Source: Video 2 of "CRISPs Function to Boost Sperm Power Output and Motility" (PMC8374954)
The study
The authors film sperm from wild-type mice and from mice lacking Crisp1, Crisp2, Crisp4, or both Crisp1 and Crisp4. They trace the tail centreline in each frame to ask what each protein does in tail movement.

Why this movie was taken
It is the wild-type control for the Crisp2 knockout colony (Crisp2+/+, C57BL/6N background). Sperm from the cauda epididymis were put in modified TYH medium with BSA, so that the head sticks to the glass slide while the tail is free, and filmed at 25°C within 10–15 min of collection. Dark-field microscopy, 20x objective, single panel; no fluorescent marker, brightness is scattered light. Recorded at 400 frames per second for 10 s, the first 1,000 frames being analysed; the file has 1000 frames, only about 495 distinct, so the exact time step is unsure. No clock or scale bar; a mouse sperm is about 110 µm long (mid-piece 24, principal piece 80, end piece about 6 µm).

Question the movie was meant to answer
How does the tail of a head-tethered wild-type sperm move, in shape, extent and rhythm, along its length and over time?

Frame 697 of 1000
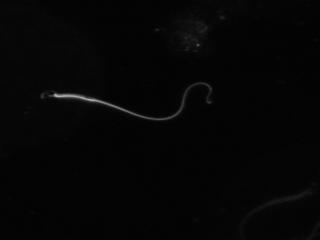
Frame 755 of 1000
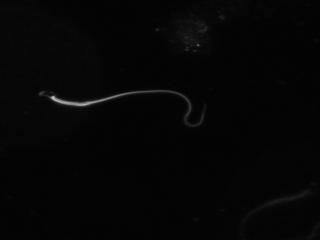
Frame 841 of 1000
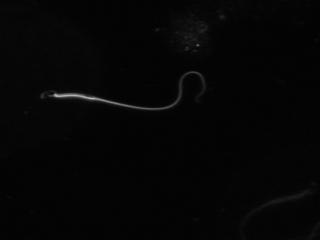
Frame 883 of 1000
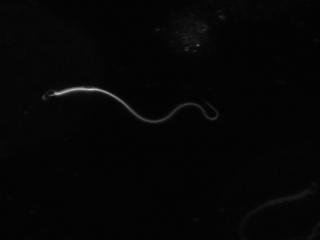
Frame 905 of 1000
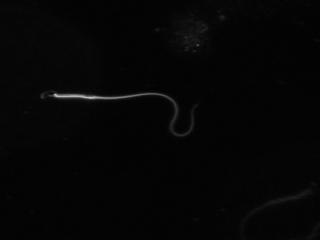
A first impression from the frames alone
The two basal switches run in opposite order: release leaves outward, return appears first beyond the annulus. In releases the mid-piece straightens as its curvature moves past the annulus (frame 685) and then arches the other way (697). In returns the opposite bend appears at or just beyond the annulus while the mid-piece is still nearly straight (143, 286, 905), and the mid-piece follows. A single base-to-tip wave would give one order for both. Possible causes are dynein switching that starts in the more flexible principal piece and recruits the mid-piece backwards, or a passive counterbend from sliding transmitted along the axoneme. The movie shows the order but not the cause.

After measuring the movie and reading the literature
One bend returns backwards in a sperm tail
In one tethered mouse sperm the base of the tail unbends in the usual head-to-tip order in 7 of 7 switches but passes the half-way point of re-bending in the opposite order in 6 of 7, a pattern not seen consistently in five other movies and whose cause is untested.

What is untested comes first: the cause. A clamped mid-piece, models with basal compliance, a roll measurement and a second such cell are all missing.

The mid-piece of this single tethered wild-type sperm holds a concave-up bend for about half a cycle, releases it and re-forms it. I traced every kept frame and timed when local curvature passed half-way between its values before and after each switch. All 7 releases run neck to principal piece (+0.30±0.02 file frames per pixel). Of 7 complete returns, 6 run the other way and 1 is simultaneous (-0.30±0.06). Three smoothings, an independent tracer and chord angles agree.

The evidence for returns is weaker by other measures. Raw zero-crossings run towards the head in only 5 of 7, and are V-shaped, earliest near the annulus. In the event average the region beyond the annulus crosses zero only about 2 frames before the proximal mid-piece; the half-level gap is about 9. The backward order is thus mainly in completion of the bend, not clearly in its onset.

Static curvature does not explain it: synthetic tails with this cell's mean shape and brightness step gave back the imposed lags, and the zero-crossing bias had the opposite sign. Negative lags were not simulated.

It does not generalise. By half-level timing, 0 of 5 other movies show a consistently reversed limb; Videos 1, 3 and 4 are base-to-tip in almost every switch. The Crisp2 knockout (Video 6) is irregular and shows opposite orders by raw zero-crossings only. A slow rhythm is not sufficient, since Video 4 also toggles slowly and runs forward.

My preferred reading, at about 0.45, is a slow, near-standing mid-piece toggle (111-125 frames) superposed on faster principal-piece waves (37-48). On return the principal piece reverses as its pro-hook bend leaves, and the stiffer mid-piece completes its reversal later. In one aborted return near frame 900 the reversal formed beyond the annulus while s=12 never reversed, although s=8 nominally did. Backward dynein recruitment and a passive counterbend remain possible.

In the source paper I found frequencies, shape modes, amplitudes and power, but no switch timing, in the text, Figs 1 and 3 and the supplements. Figs 2, 4, 5 and 6 were not opened. The nearest paper opened is the same group's tethered-sperm study, with mean anti-hook mid-piece curvature; human sperm show temporal asymmetry with both waves base to tip. What is left as new is the opposite half-level order in one cell: a new case of unequal half-beats.

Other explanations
(1) Active switching that starts in the proximal principal piece and recruits mid-piece dyneins backwards. For: 6/7 returns graded in half-level time with a lag similar in size to the forward one. Against: 1/7 simultaneous, 1 aborted, raw zero-crossings only 5/7 and near-simultaneous onset on average. About 0.15; kinematics cannot exclude it. (2) Passive counterbend: opposite curvature appears at s about 50 while a pro-hook bend occupies s=85-105 (-0.015 near the event). For: sign and timing. Against: in the kymograph many distal pro-hook bends pass without a return; I did not count them. About 0.2. (3) Static curvature or centreline error at the thickness step: tested against, not supported; about 0.05. (4) Out-of-plane tilt, roll or head pivot: annulus arc position varies by 2 px (41-43), which is insensitive to moderate tilt; roll not measured; about 0.1.

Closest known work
Nearest opened: PMC8159377 (same group and assay). Same: tethered mouse sperm with anti-hook mean mid-piece curvature, waves described as travelling down the filament. What is left as new: opposite half-level order of the two mid-piece switches, in one cell; not in the passages I read. PMC5680276 (opened): tethered human sperm, second harmonic and sawtooth curvature, so the half-beats differ in time; both waves travel base to tip. PMC10061002 (opened): Ciona P- and R-bends separately regulated; no backward order in the passages read. Search results only, not opened: PMC8217517 (basal sliding coupled to head kinking), PMC10063217 (curvature-control model), PMC9536576 (tip-to-base waves in Trypanosoma).

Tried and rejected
Static curvature or thickness-step artefact (synthetic control). Dependence on smoothing or tracer. Duplicate frames: only 5 near-identical pairs among kept frames. Large foreshortening: annulus position nearly constant. Head correlation not used: its window is contaminated by the mid-piece. Times not converted to ms because the frame step is unsure. A check returned no output and was redone; a check stopped at the chord step, fixed in a check. Corrected from the first version: the average zero-crossing gap, the Video 1 counts, and the statement that raw zero-crossings fully agree.

